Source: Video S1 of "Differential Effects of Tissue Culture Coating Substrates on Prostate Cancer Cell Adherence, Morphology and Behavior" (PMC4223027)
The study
The authors grow LNCaP cells, a human prostate cancer line derived from a lymph node metastasis and known to hold weakly to culture surfaces, on bare wells or on wells pre-coated with poly-L-lysine, poly-L-ornithine, fibronectin, laminin or collagen type IV. They compare adherence, shape, growth and movement.

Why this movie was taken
It is the uncoated control in a set of six time-lapse movies, one per surface. Cells were seeded at 15,800 per square cm in a 6-well plate, in a well with no coating and no drug treatment. The image is label-free transmitted light in grey, with no fluorescent marker, from a Zeiss Axio Observer with a 20x objective; a single panel. The printed clock runs from 0 to about 96 h. The methods say one image every 15 min, but 193 frames over 96 h suggests about 30 min between frames in this file. Scale bar 50 µm.

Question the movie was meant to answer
How do the shape, position and contacts of LNCaP cells on an uncoated surface change, if at all, over four days?

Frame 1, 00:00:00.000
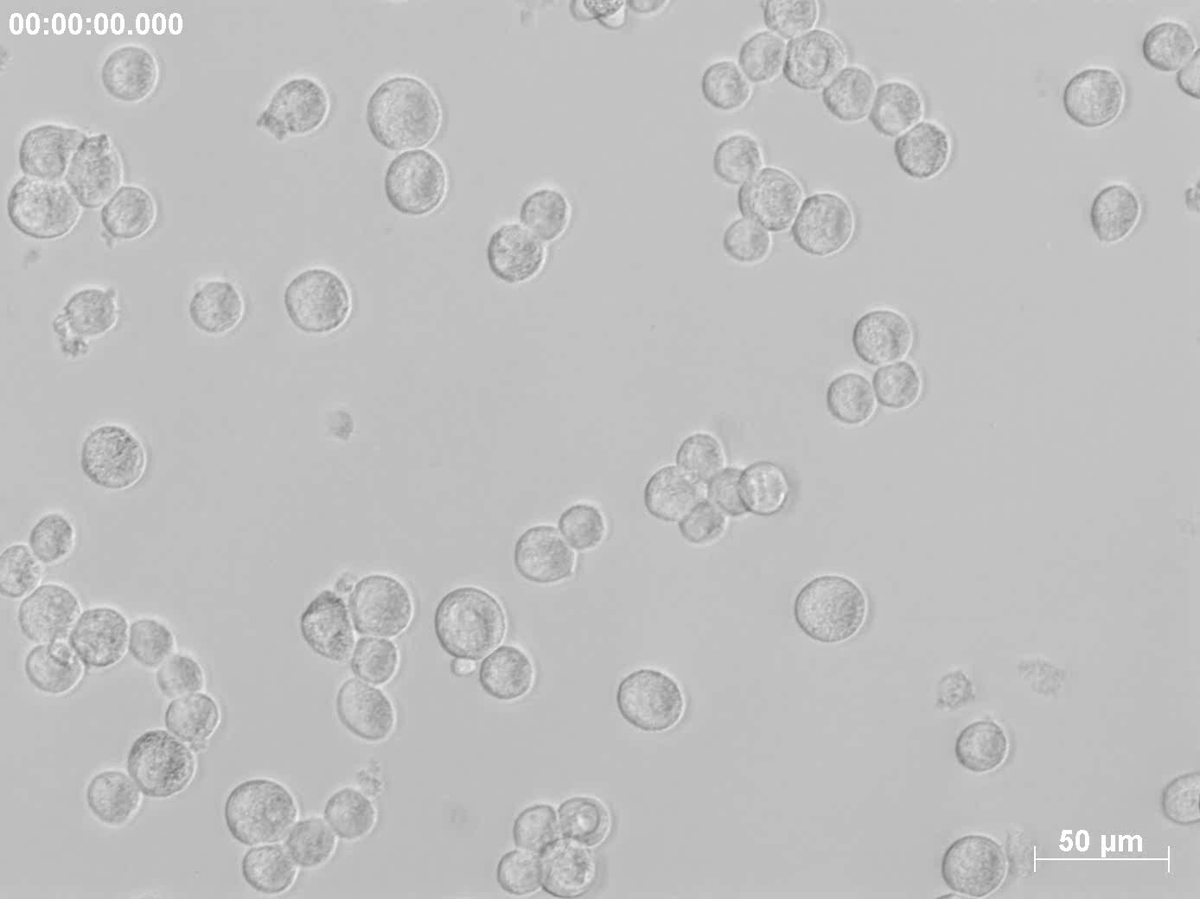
LNCaP cells are epithelial-derived cancer cells that normally settle from suspension, bind the surface through integrins, and then use actin-driven protrusions to flatten and extend processes. Bare plastic offers no deposited matrix, so the integrins must rely on proteins adsorbed from the medium (probably from serum) or on matrix the cells secrete themselves. LNCaP cells are also known to express E-cadherin, so cell-cell adhesion competes with their weak hold on the substrate. The movie tests how that balance plays out over four days, as a baseline for the coated wells.

At the start the cells have landed but not spread. Nearly all are spheres roughly 18–28 µm across with smooth edges and no lamellipodia or long processes, the shape cortical tension imposes when adhesion to the surface is slight. Many already touch, in pairs, short chains and groups of four to six. Their mostly small contact areas suggest young or weak junctions, though a single frame cannot tell whether the groups met while settling or were never fully separated after detachment. The range of sizes probably reflects different cell-cycle stages or ploidy. A few cells carry ragged material at their edges, either blebs or attached debris from damaged neighbours, so some may have been injured during harvesting.

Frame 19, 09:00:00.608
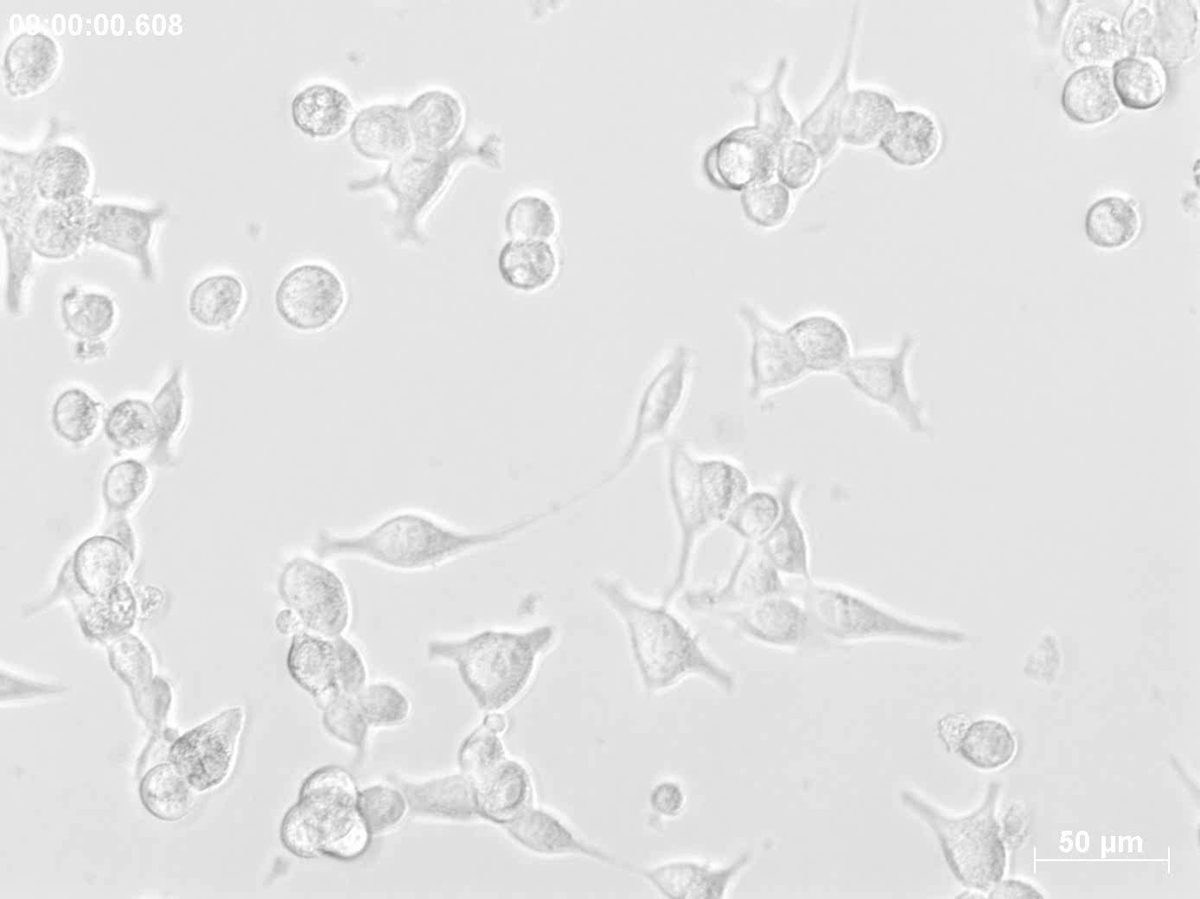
Over these nine hours, many LNCaP cells have gripped the uncoated surface and spread, so adsorbed or self-made matrix is apparently enough for integrins to start pushing actin-driven protrusions. Onset is staggered: the first processes appear by about 3 h, and many cells are spindle-shaped or star-shaped by 9 h. Once a cell commits it changes quickly, with one sphere near the centre becoming star-shaped between 7.5 and 9 h.

Contacts both break and form. A central pair separates after 4.5 h and moves roughly 100 µm apart, joined only by a fine strand, probably a retraction fibre or membrane tether. Elsewhere groups merge and cells pile up, so cohesion still rivals substrate adhesion.

Two of the largest spheres were each replaced by two smaller cells, most likely by division, supporting the cell-cycle explanation for size. Several ragged-edged cells remain round, consistent with injury, but so do some smooth ones, which may simply be slow to attach.

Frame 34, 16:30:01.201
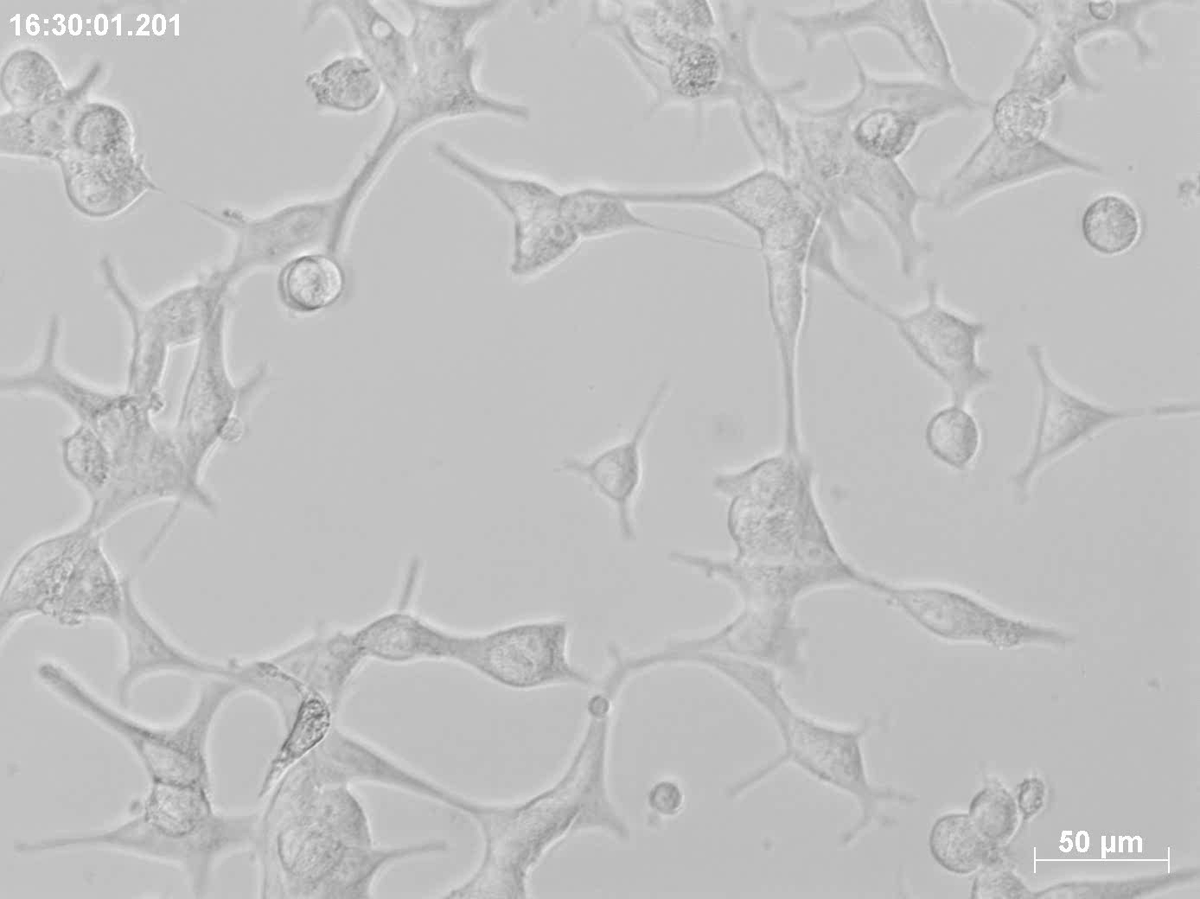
The LNCaP cells are now joining up as well as spreading: most of the beaded chains and piles have flattened into a network of star-shaped cells linked by long processes around open, cell-free gaps. Cohesion and substrate grip therefore work together here, as cells probably crawl until they meet neighbours and then hold on, perhaps through E-cadherin. Links remain provisional, though: one thin tether stretched between separating cells at 15 h is gone by 16.5 h.

Slow attachment now explains some smooth round cells. One pair stayed round until about 14 h, when a neighbour's process touched it, and had spread by 15 h; whether contact triggered this is unclear. Division explains others: a large sphere pinched into a dumbbell at 10.5 h and was two cells by 11 h. An already spread cell also rounded up to about 28 µm at 13 h and was two cells by 14 h, consistent with mitosis.

One dense chain cell contracts into a bristly ball at 13.5 h, then is stretched out again and looks vacuolated from 14.5 h. It may be injured or dying, but this rounding was reversible. A few cells remain round.

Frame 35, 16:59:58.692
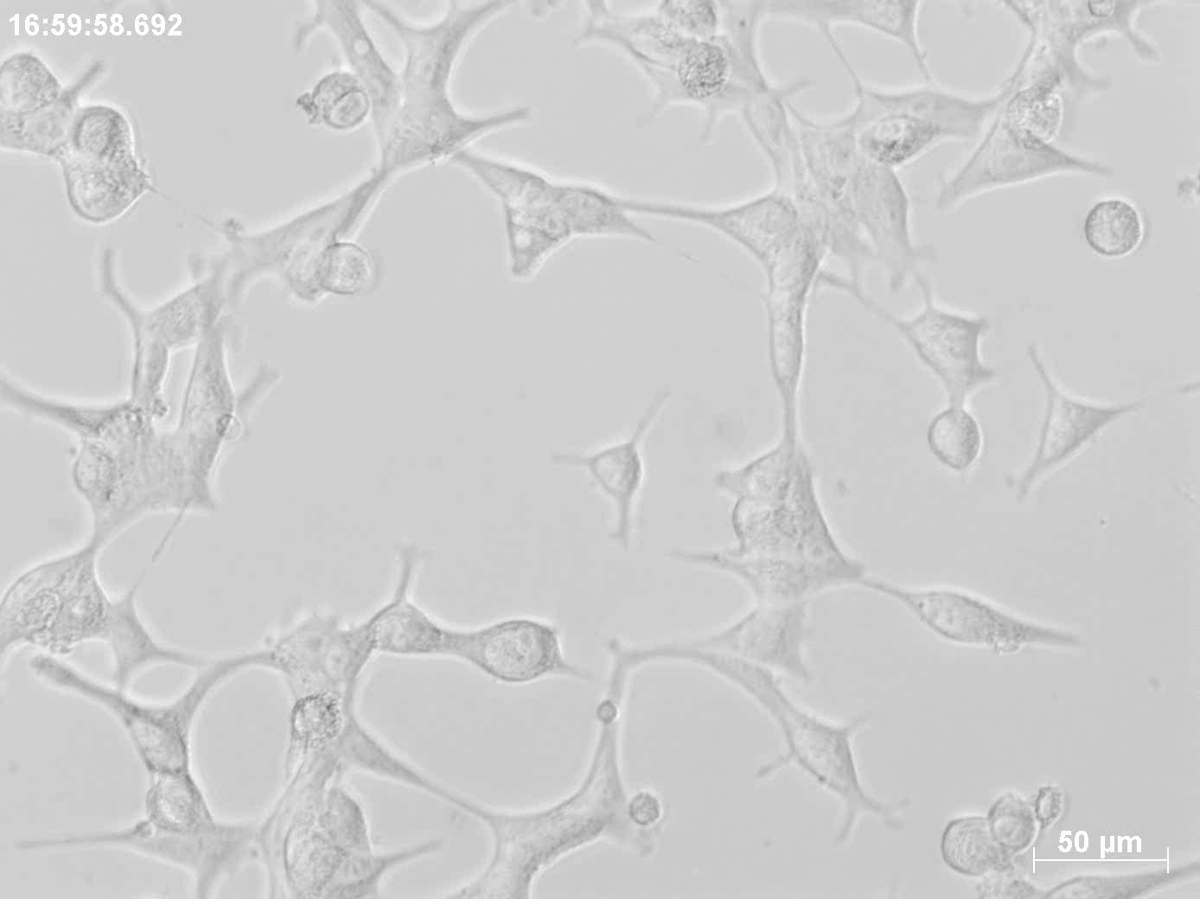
The dense, vacuolated cell has again let go of its elongated shape. At 16.5 h it was stretched between neighbours with a tapering tail at each end; half an hour later both tails are gone and it is a compact, granular ball about 18 µm across, sitting against the spread cells. Loss of focal adhesions and junctions with cortical contraction would produce this, as in apoptosis, but the cell rounded in the same way at 13.5 h and was drawn out again, so contraction alone does not prove death. Mitotic rounding is another alternative, though the density and vacuoles argue against it. The surrounding cells remain connected, so losing this link has not broken the network.

Elsewhere the network keeps remodelling. The pair in the upper centre now meets the tip of the star-shaped cell beside it, closing a gap. The isolated cell at the right has drawn part of its long process out to a fine thread with a thicker segment beyond it, as when a strand is stretched between a cell and its far anchor. Making and thinning of contacts therefore still run side by side.

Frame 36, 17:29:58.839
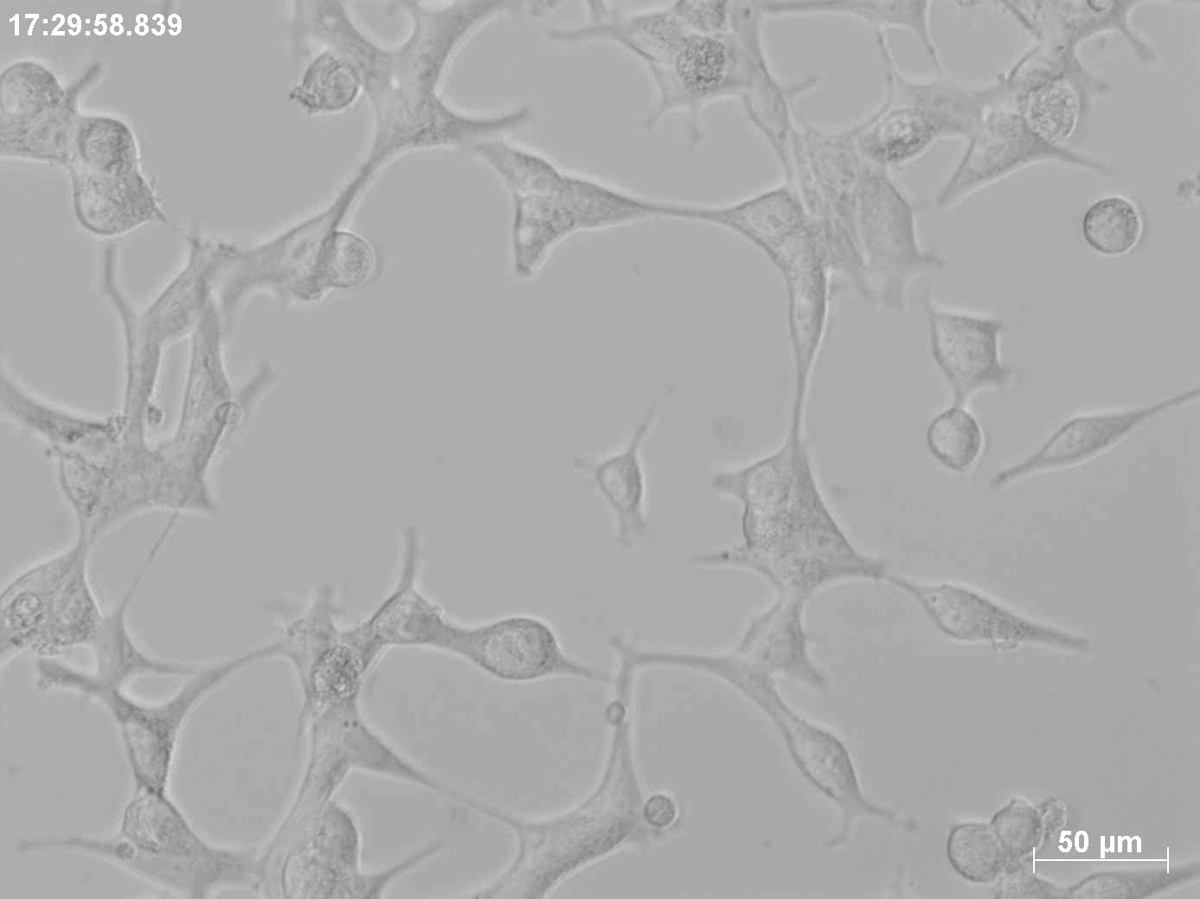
The LNCaP network is reinforcing some links while cutting others, with no net change in its overall layout. The upper-centre pair's new contact has become a smooth, continuous bridge to its neighbour, and the piled cells in the central column have flattened into one broad triangle with less distinct borders. Both suggest maturing adhesion, though junctions cannot be seen directly here. Meanwhile the cell holding a round partner at the right has lost its long process to the network and become compact, yet keeps that partner.

The isolated cell at the far right changes fastest: within half an hour its three-cornered form becomes a spindle. Its upper arm is gone and the strand that had thinned to a thread is a thick, tapering process again, so the cell has re-extended along it. Actomyosin contraction probably withdrew one arm while protrusion favoured another.

The granular ball in the lower-left network shifts by about one diameter along the spread cells without dividing, consistent with weak attachment.

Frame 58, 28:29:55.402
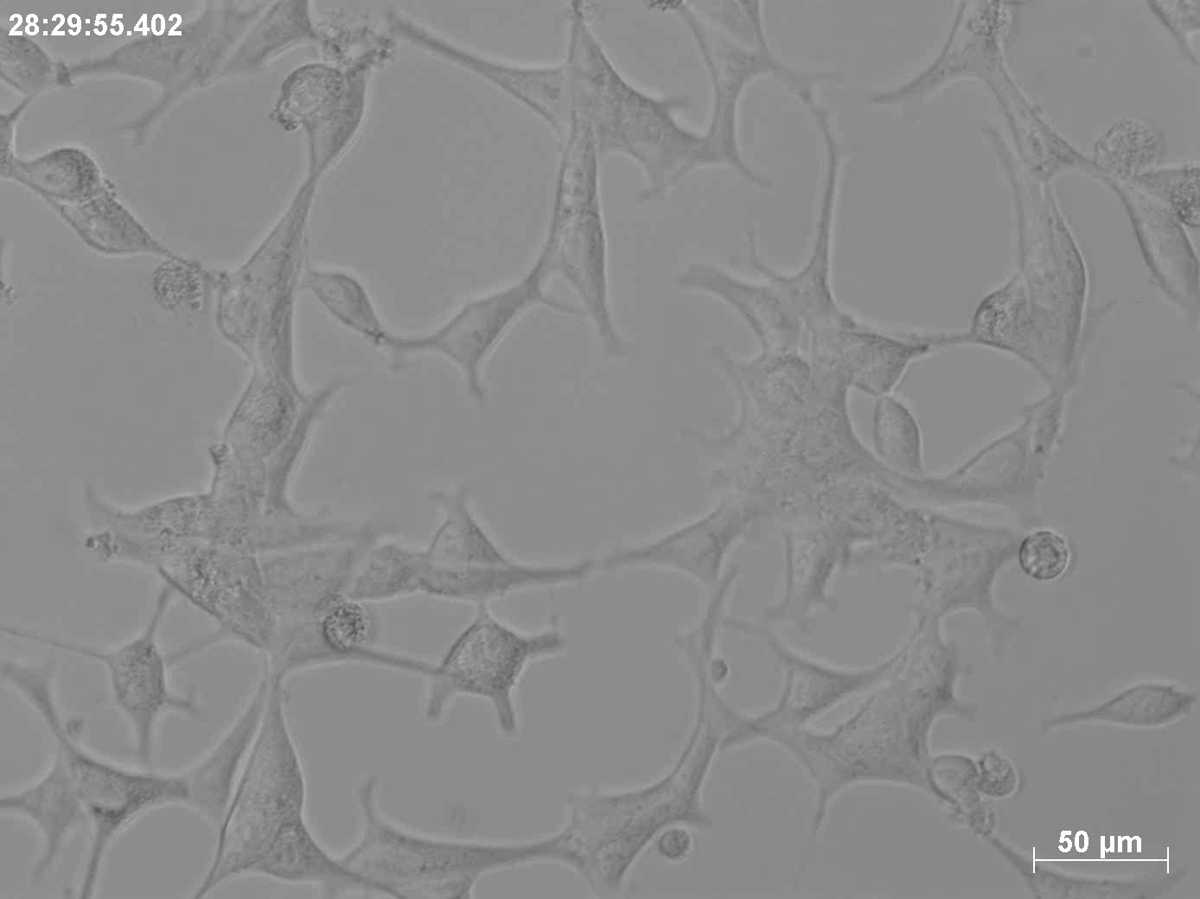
The LNCaP cells are gathering their network into fewer, broader nodes. In the right-centre column, separate cells have flattened into a wide sheet with indistinct borders, and another sheet has formed in the lower left. Junctional adhesion and actomyosin tension probably draw neighbours together while substrate grip keeps them flat. The two nodes join only between 26.5 and 28.5 h, when the cells between them extend and bridge the gap, so slow gathering ends in quick linkage.

Rounded cells meet different fates. A spindle below the right column rounds by 19.5 h, is apparently two cells by 21 h and then spreads again, probably a division. A round cell in the lower left flattens into its sheet after 23 h. The granular ball beside it stays round and undivided for 11 h, which argues against mitosis and favours a dying cell. Near the top, a clear sphere has ballooned to about 35 µm at 25 h and is gone by 26.5 h, with debris nearby, suggesting lytic death.

The right-hand cell's round partner did not stay; it had moved to the neighbouring spindle by 19.5 h.

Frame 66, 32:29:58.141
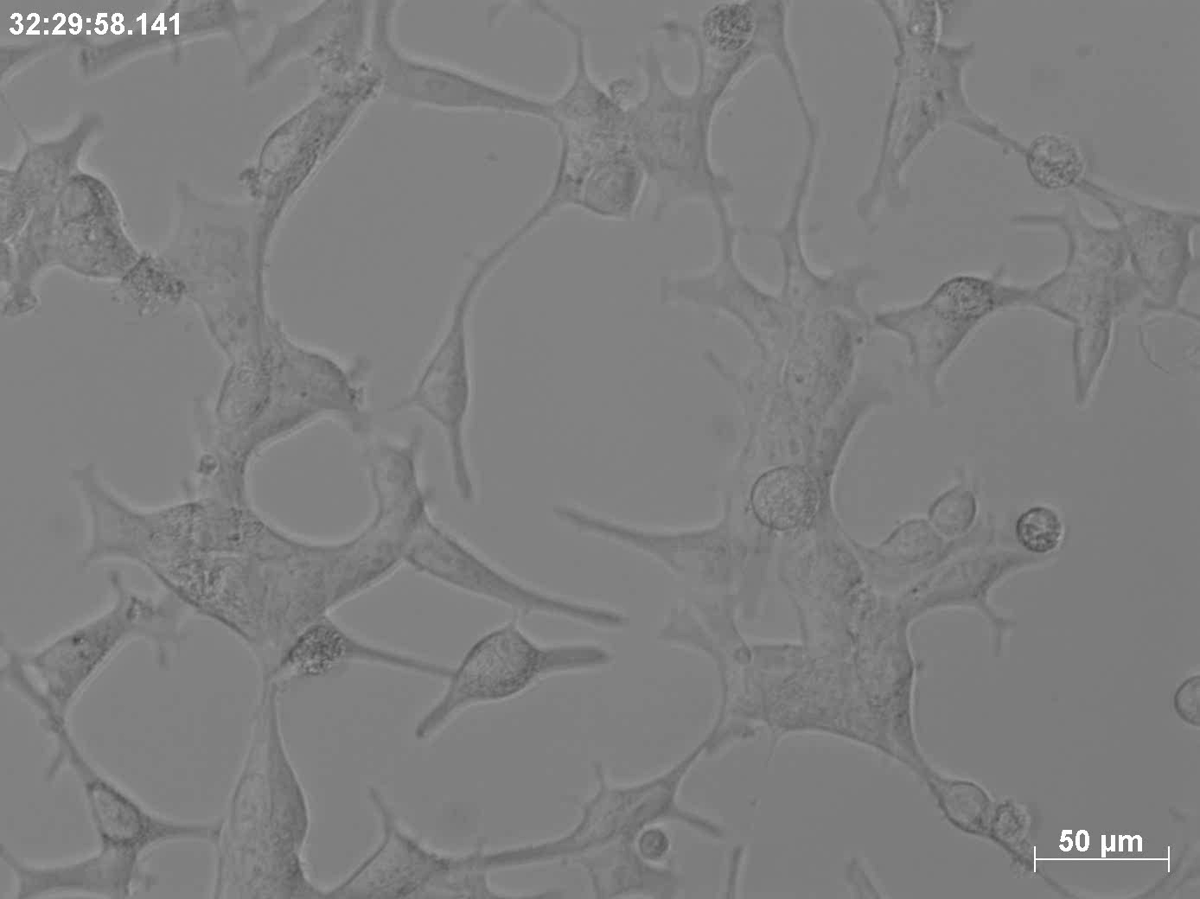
The LNCaP cells keep compacting their nodes while dividing within the network, and bridges between nodes prove disposable. The link between the lower-left and right-centre nodes, described earlier as a join, parts between 29.5 and 30 h, having lasted only one to two hours. Within the nodes, cells close ranks: the right column merges with its lower neighbours into a broad sheet, and the lower-left sheet gains smooth, concave edges, as expected where actomyosin tension pulls between anchored points.

Spread cells still let go to divide. A tall cell at the upper right rounds by 29 h, becomes a cluster of round cells by 30 h and respreads by 32 h. Another beside the right column rounds by 31 h and is two cells by 31.5 h. A large sphere now in that column may be next.

The lower-left granular ball sits on the long process of a neighbouring spindle and looks teardrop-shaped by about 32 h. The process was there before and belongs to the spindle, so this is not clear evidence that the ball is respreading.

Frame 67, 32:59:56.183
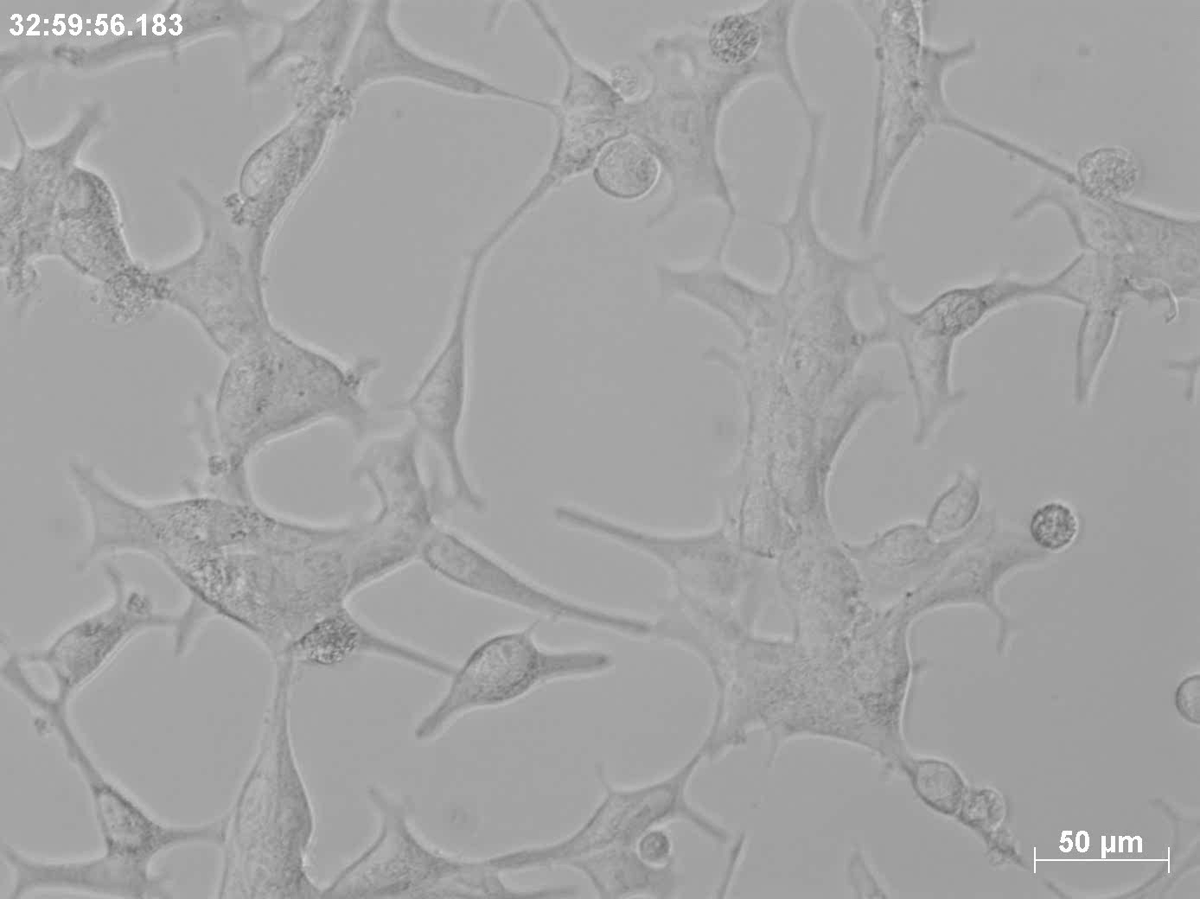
The LNCaP cells rebuild the bridge between the lower-left and right-centre nodes. The spindle leaving the lower-left node lengthens by about 10 µm, and its tip now meets the edge of the right-centre sheet, which it faced across a short gap. Bridges are therefore replaceable as well as disposable, probably because actin-driven tips keep probing and hold where they meet a neighbour. At the upper right, a long process likewise now runs directly onto the neighbouring cells, which have closed into a broader sheet, while the granular ball once wedged between them has shifted onto that sheet.

Cell-cycle shape changes probably continue. A bulging cell in the upper-centre node becomes a clear sphere about 25 µm across, consistent with mitotic rounding. The large sphere in the right column is gone, leaving flatter, elongated outlines; division followed by quick respreading is possible, but no separate daughters are clear, so it may simply have flattened. The lower-left granular ball still sits on its neighbour's process.

